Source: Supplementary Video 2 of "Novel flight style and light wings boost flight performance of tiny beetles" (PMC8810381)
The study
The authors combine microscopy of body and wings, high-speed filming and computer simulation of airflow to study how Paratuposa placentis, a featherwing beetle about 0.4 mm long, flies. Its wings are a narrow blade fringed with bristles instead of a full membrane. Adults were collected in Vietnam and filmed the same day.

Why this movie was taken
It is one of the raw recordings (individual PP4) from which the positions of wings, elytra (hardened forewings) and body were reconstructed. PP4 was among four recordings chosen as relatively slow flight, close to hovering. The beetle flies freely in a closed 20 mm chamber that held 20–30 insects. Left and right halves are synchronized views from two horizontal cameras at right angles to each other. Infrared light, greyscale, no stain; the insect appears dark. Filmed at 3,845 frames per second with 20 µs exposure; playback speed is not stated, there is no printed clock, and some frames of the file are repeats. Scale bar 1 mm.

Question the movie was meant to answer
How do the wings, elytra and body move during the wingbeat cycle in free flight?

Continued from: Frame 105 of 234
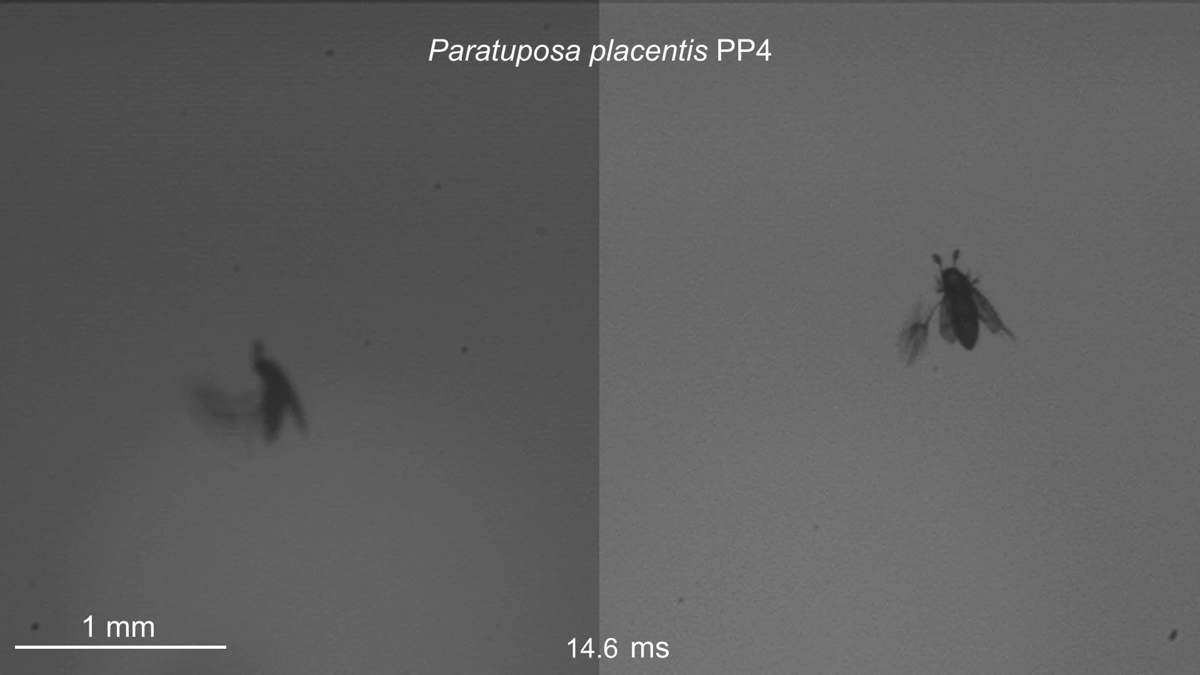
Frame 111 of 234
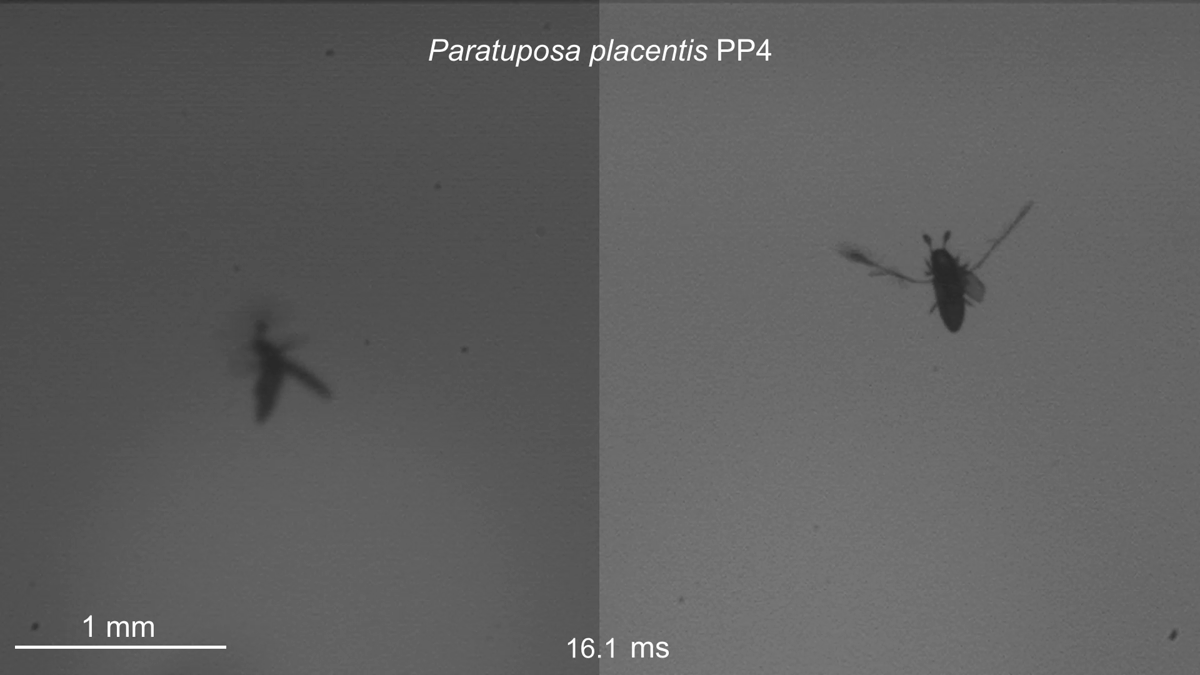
The beetle completes its third ventral recovery and opens into a fourth anatomical upstroke, with its bristled blades apparently turned to slip upward as they did dorsally. Between 14.8 and 15.3 ms the wings draw in and rise past the head. From the front they look narrow, whereas the side view shows a broad, blurred patch on the ventral side, so the blades probably rise roughly within their own plane, near the body's midplane. They part at 15.6-15.9 ms and spread wide by 16.1 ms, matching 10.4-10.9 ms and extending the 5.2 ms period to three cycles.

The body climbs about 0.08 mm, again more slowly after 15.1 ms, which supports some lift loss in ventral recovery, although pitching still blurs this.

The elytra stay near the abdomen until about 15.3 ms, then open dorsally to about 60°. The abdomen tilts 5-10° ventrally by then and hardly moves while they open, so the tilt again accompanies the elytral reversal. One blade again broadens first, as at 10.9 ms, so a persistent yaw relative to the camera is likelier than a chance difference in blade rotation.

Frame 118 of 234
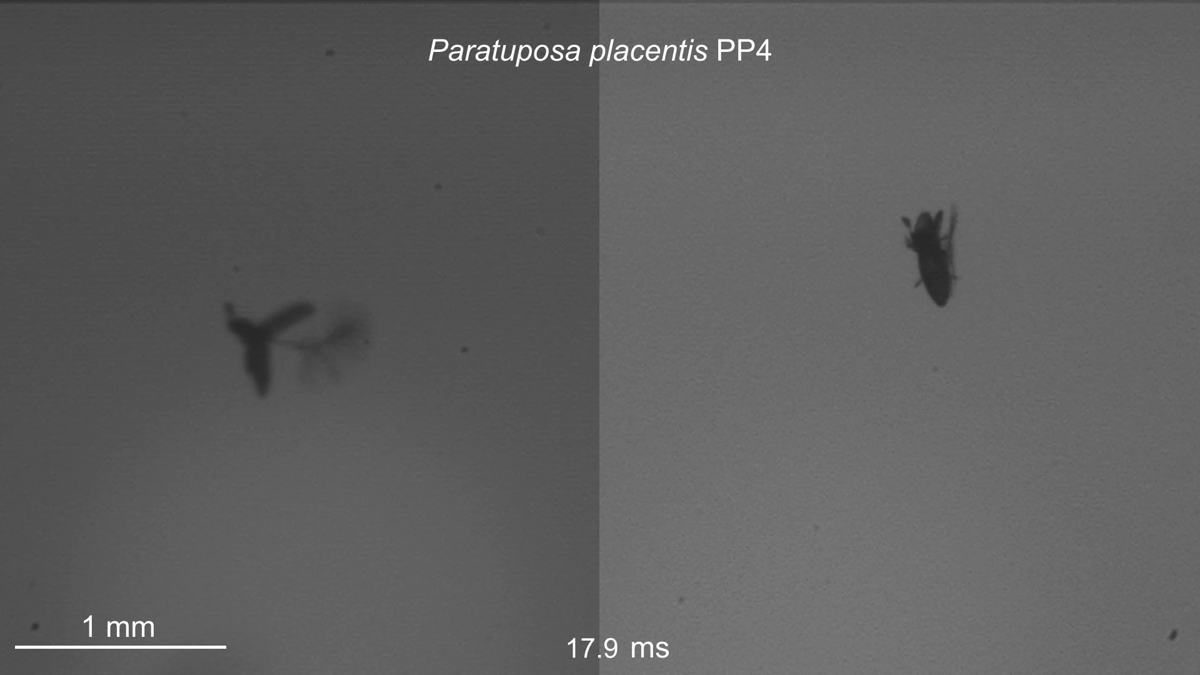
The beetle makes its fourth anatomical upstroke and enters dorsal recovery again, reaching at 17.9 ms nearly the posture seen at 12.7 ms, one period earlier. In the front view each bristled wing turns through roughly 75-80° between 16.1 and 16.6 ms. By 17.2 ms the wings are together behind the abdomen, and they then climb more gradually. The front view reduces them to thin lines while the side view shows a stalk opening into a wide fringe, again consistent with blades slipping upward in their own plane.

The wing that broadens first also thins first, at 16.6 ms, while its partner is still broad. Both therefore seem to make similar rotations seen at offset phases; lean and yaw probably explain most of this, though a small true lead remains possible.

The elytra swing up about 60-65°, mostly by 17.2 ms, as the body pitches some 15-20° head-ventrally, repeating the counterbalancing pattern. The body climbs about 0.12 mm. The abdomen tip eases from nearly 80 to about 55 mm/s as pitching ends, so dorsal recovery gives at most a modest loss of climb.

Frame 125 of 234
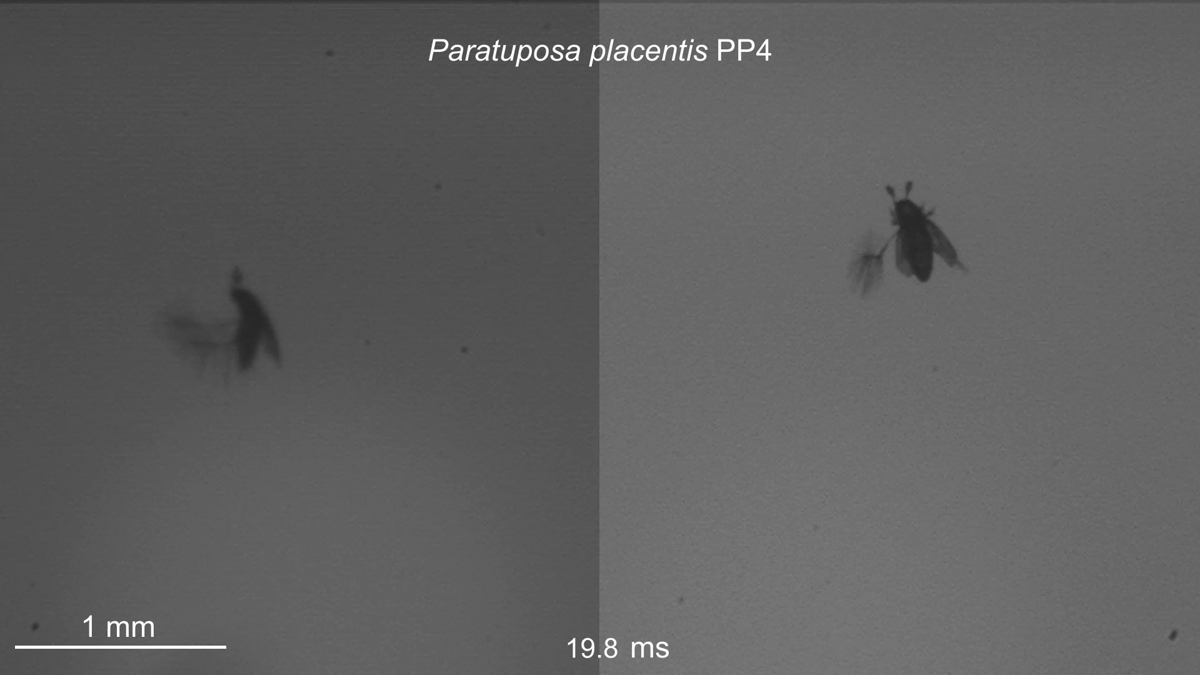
The beetle makes its fourth anatomical downstroke, ending dorsal recovery and turning its bristled blades broadside to row air downward. From 18.2 to 18.7 ms the wings part into a narrow-bladed V above the head. By 19.2 ms they lie nearly straight out with open fringes and are crossing to the ventral side, where the side view shows a broad patch at 19.8 ms. The match to 13.0-14.6 ms extends the 5.2 ms period to this stroke.

The wing that is broader at 19.2 ms is already narrower than its partner at 19.5 ms. This exchange argues against one blade simply rotating less; yaw probably offsets when each faces the camera, though a small true lead remains possible.

The body rises about 0.11 mm, faster after 18.7 ms, consistent with drag-based lift. The elytra fall through roughly 95°, about half of it between 18.7 and 19.2 ms as the wings sweep. They turn opposite to the wings while the body pitches back 10-15°, again fitting inertial counterbalancing.

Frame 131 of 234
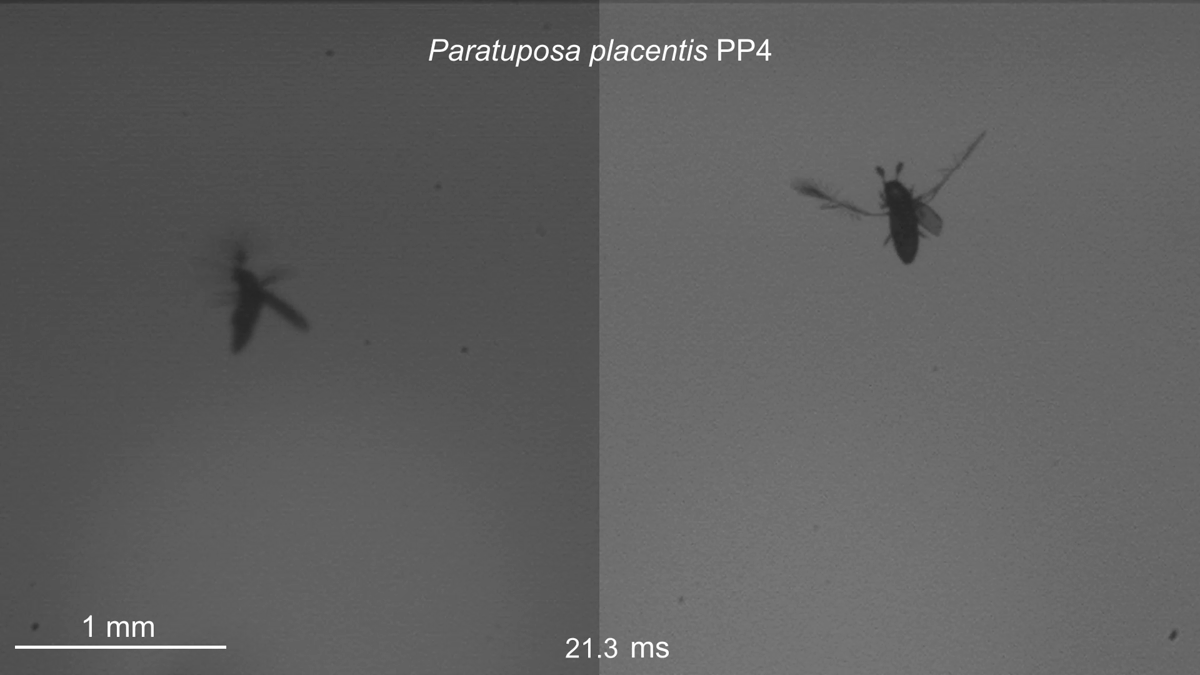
The beetle finishes its fourth ventral recovery and accelerates into a fifth anatomical upstroke. By 20.3 ms the bristled wings have closed in front of the body, and by 20.5 ms they rise past the head. They are narrow from the front but form a blurred ventral patch in the side view, again as if slipping upward in their own plane. The angle between them then widens from about 40° to 65° to 110° between 20.8 and 21.3 ms. This matches 15.6-16.1 ms, extending the 5.2 ms period to four cycles.

At 21.3 ms the more lowered wing curves so that its blade trails its stalk. Air drag probably flexes it as it starts to push, although perspective could contribute.

The elytra stay near the abdomen until about 20.5 ms, then open dorsally to about 60°. The abdomen tilts 5-10° ventrally by then and hardly moves while they open, so it seems to react to the elytral reversal. The body climbs about 0.08 mm. Antennae and abdomen tip both slow from near 90 to 40-50 mm/s, which strengthens the case that ventral recovery costs lift.

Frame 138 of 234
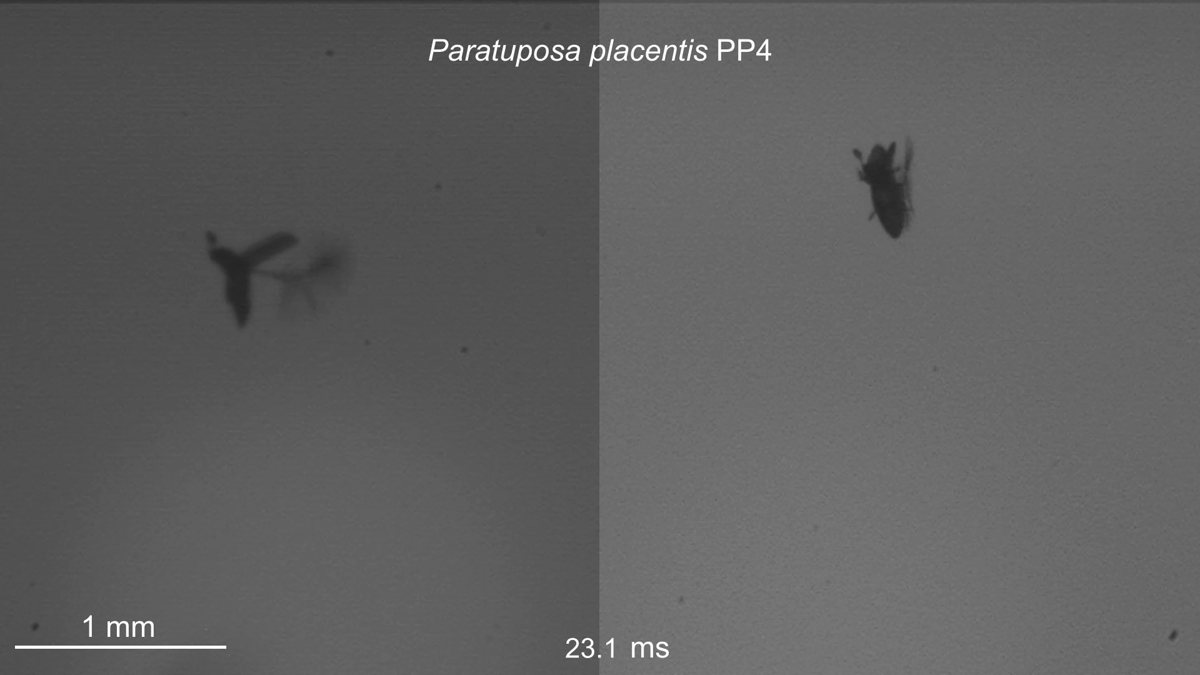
The beetle makes its fifth anatomical upstroke and enters dorsal recovery, repeating the posture of 17.9 ms one 5.2 ms period later. Each bristled wing rotates about 70° in the front view between 21.3 and 21.8 ms, rowing outward and downward, then lies behind the abdomen by 22.4 ms. The blade patch then climbs about 0.27 mm in the side view by 23.1 ms, roughly a third as fast as I estimate for the sweeping tips. Slower travel, as well as blades aligned with their motion and close together, should therefore reduce downward drag. The body climbs about 0.12 mm; during recovery the abdomen tip slows from about 75 to 60 mm/s but the antennae hold near 50, so little lift is lost, which fits.

The elytra swing up about 65°, over half of it by 21.8 ms, while the body pitches some 20° head-ventrally, again as expected for inertial counterweights.

The trailing curve seen at 21.3 ms is no longer obvious at 21.6 ms, although the wing is still sweeping fast. That weakens the drag-flexing explanation and makes perspective more likely.

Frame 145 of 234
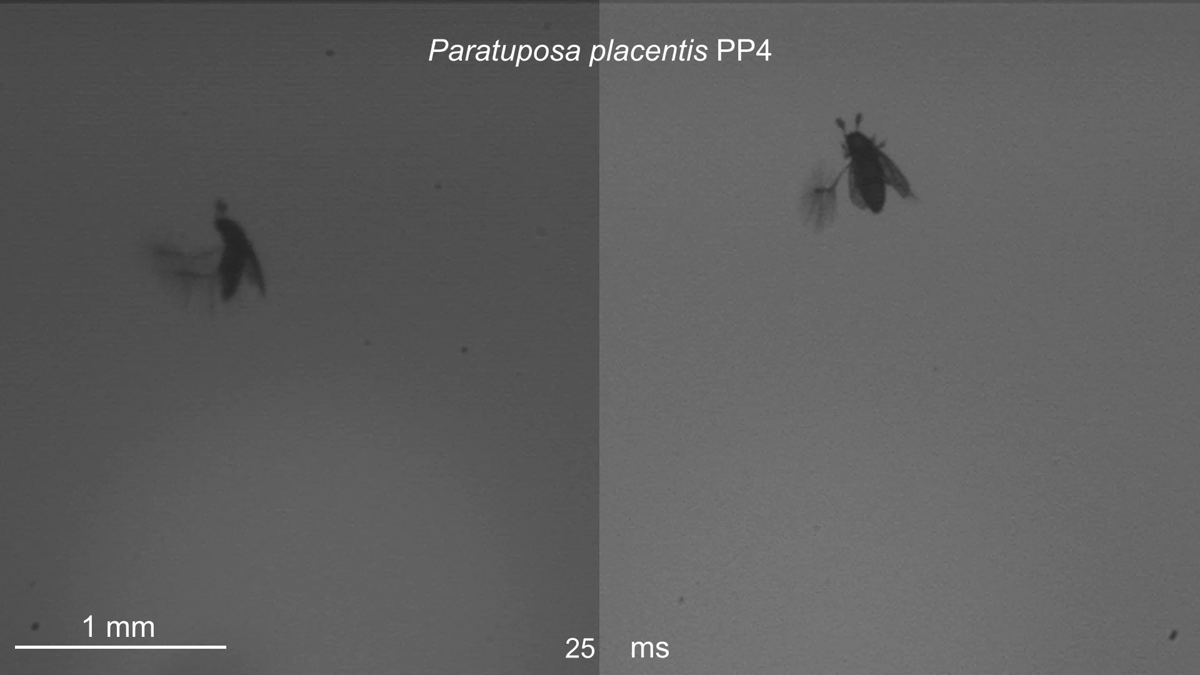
The beetle makes its fifth anatomical downstroke, and the paired views now show how the blades meet the air. By 23.7-23.9 ms the wings part into a narrow-bladed V, ending dorsal recovery. At 24.4 ms the fringes are open from the front, but the side view reduces them to a thin streak slanting upward and ventrally. The blades then reach the ventral side, so they were travelling down and ventrally, at a steep angle to that slant. This is more direct support for drag-based rowing. Such drag would push the body up and dorsally, and the opposite half-stroke could cancel the dorsal part.

The body climbs about 0.12 mm. The elytra stay raised until about 23.9 ms, then fall through roughly 95°, opposite to the wings, as the body pitches back 10-15°, again fitting inertial counterbalancing. The match to 18.2-19.8 ms extends the 5.2 ms period to another downstroke, including the same wing narrowing first, probably from yaw.

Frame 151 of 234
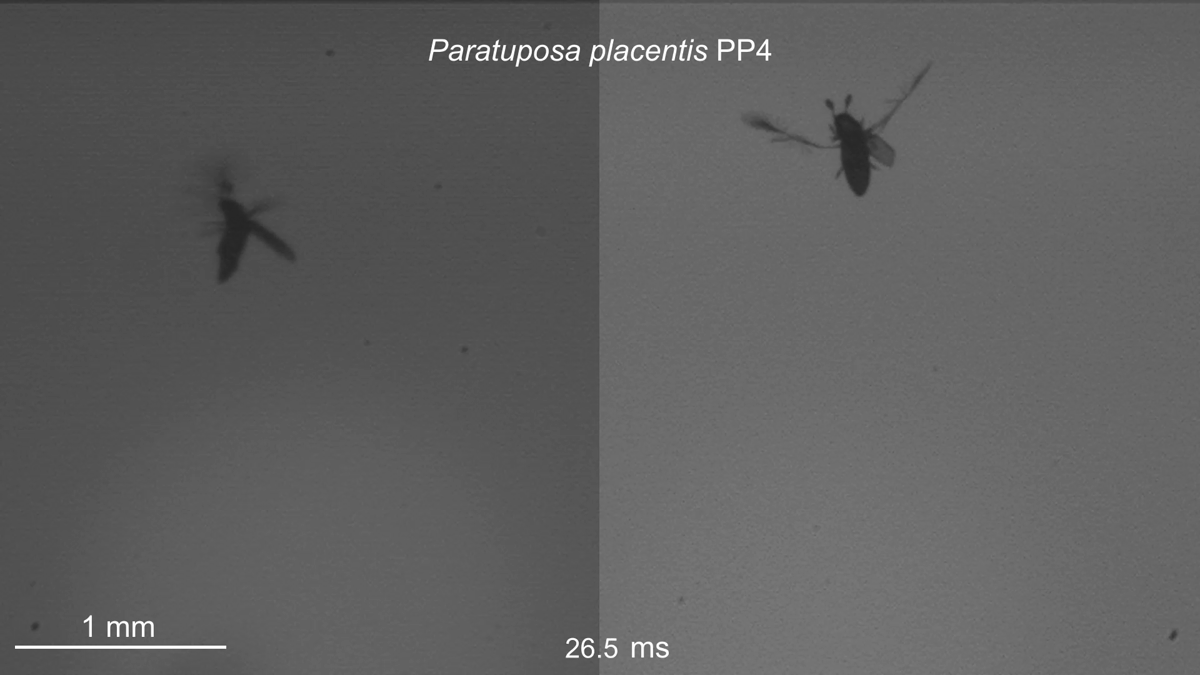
The beetle completes its fifth ventral recovery and begins a sixth anatomical upstroke. By 25.5 ms the bristled wings rise in front of the body, and they part past the head from 25.7 ms. The angle between them then widens to about 110° by 26.5 ms, matching 21.3 ms and extending the 5.2 ms period to five cycles.

At 26.5 ms the side view shows bristles on both sides of the thorax, probably the more lowered wing seen nearly end-on. Its blade seems to slant upward and dorsally, roughly the mirror image of the downstroke slant at 24.4 ms. Moving down and dorsally, it should be pushed up and ventrally, which would help cancel the downstroke's dorsal push, though blur makes this tentative.

The elytra stay near the abdomen until about 25.7 ms, then open to about 60°. The abdomen tilts 5-10° ventrally, nearly all of it by 25.5 ms, before that opening, so it fits a reaction to the elytra stopping and reversing rather than a counter-rotation throughout. The body climbs about 0.09 mm. Antennae and abdomen tip both appear to slow this time, strengthening the case that ventral recovery costs lift.

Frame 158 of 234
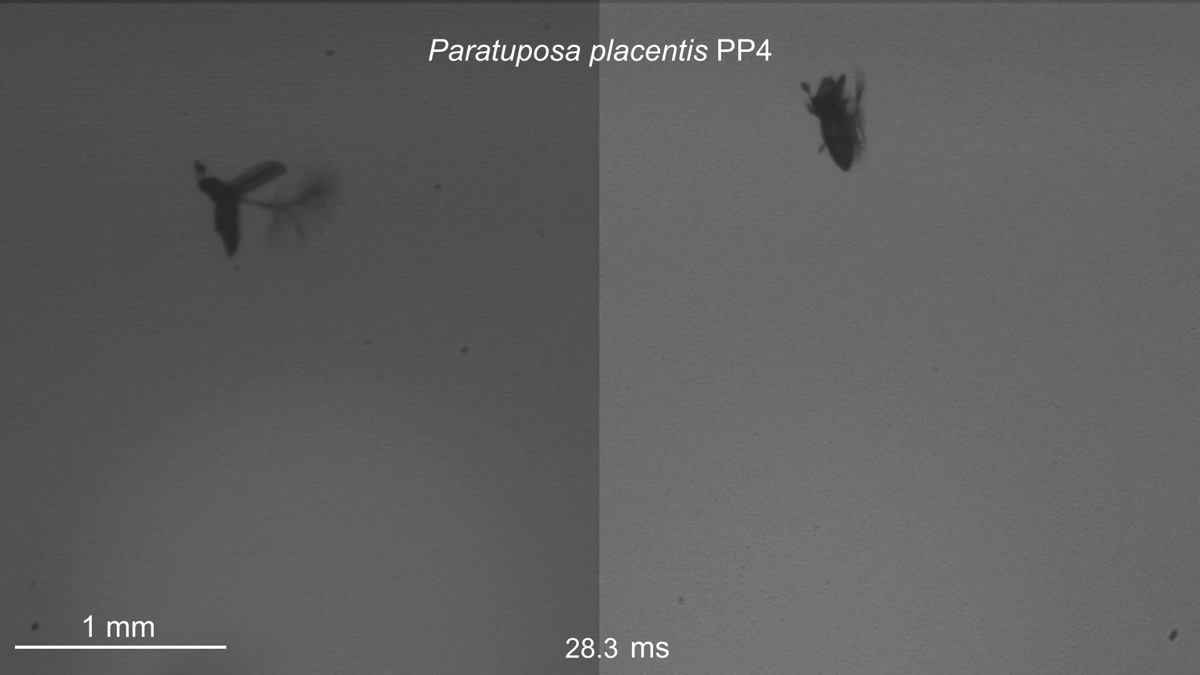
The beetle makes its sixth anatomical upstroke and enters dorsal recovery, matching 21.3-23.1 ms one 5.2 ms period earlier. From 26.5 to 27.0 ms both bristled blades row outward and down. By 27.6 ms they are together behind the abdomen, then climb more slowly until the side view shows a wide fringe just below the elytra at 28.3 ms.

The front view now catches the blades beside the abdomen instead of hidden behind it. At 27.6 ms they appear as narrow, roughly parallel streaks, while the side view shows spread bristles. This more directly supports two closely spaced blades rising almost edge-on, which should reduce downward drag. Their sideways offset, and the elytra showing mainly on that same side at 26.5 ms, also strengthen yaw as the cause of the apparent left-right difference.

The elytra swing up about 65°, over half of it by 27.0 ms, while the body pitches some 20° head-ventrally, again fitting counterbalancing. The body climbs about 0.12 mm. During recovery the abdomen tip slows from about 75 to 60 mm/s while the antennae keep to about 45-55, so little climb is lost.

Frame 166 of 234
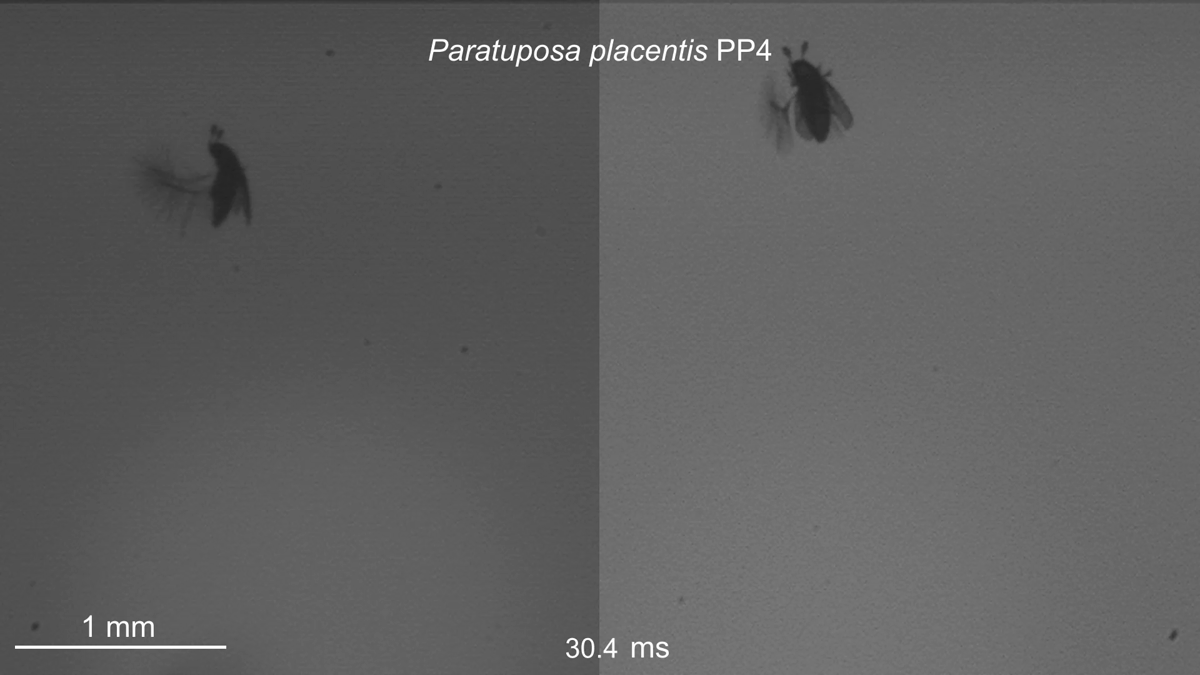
The beetle makes its sixth anatomical downstroke, again rowing with blades set across their path. By 29.1 ms the wings part into a narrow-bladed V. At 29.6 ms they reach nearly straight out with open fringes, while the side view reduces them to the same thin streak, slanting upward and ventrally, seen at 24.4 ms. That extends the 5.2 ms period and makes the steep blade angle repeatable. By 30.4 ms the wings are ventral and drawing in.

In the front view, the ventral wings now lie on the opposite side of the abdomen from where they lay during dorsal recovery. A yawed body seen obliquely predicts this swap, whereas sideways lean alone does not, so yaw probably explains most of the left-right difference.

The elytra stay raised until 29.1 ms, then fall through roughly 95°, opposite to the wings, as the body pitches back 10-15°, again fitting counterbalancing. The body climbs about 0.14 mm, faster after 29.1 ms, consistent with drag-based lift, though pitching contributes to the abdomen tip's motion.

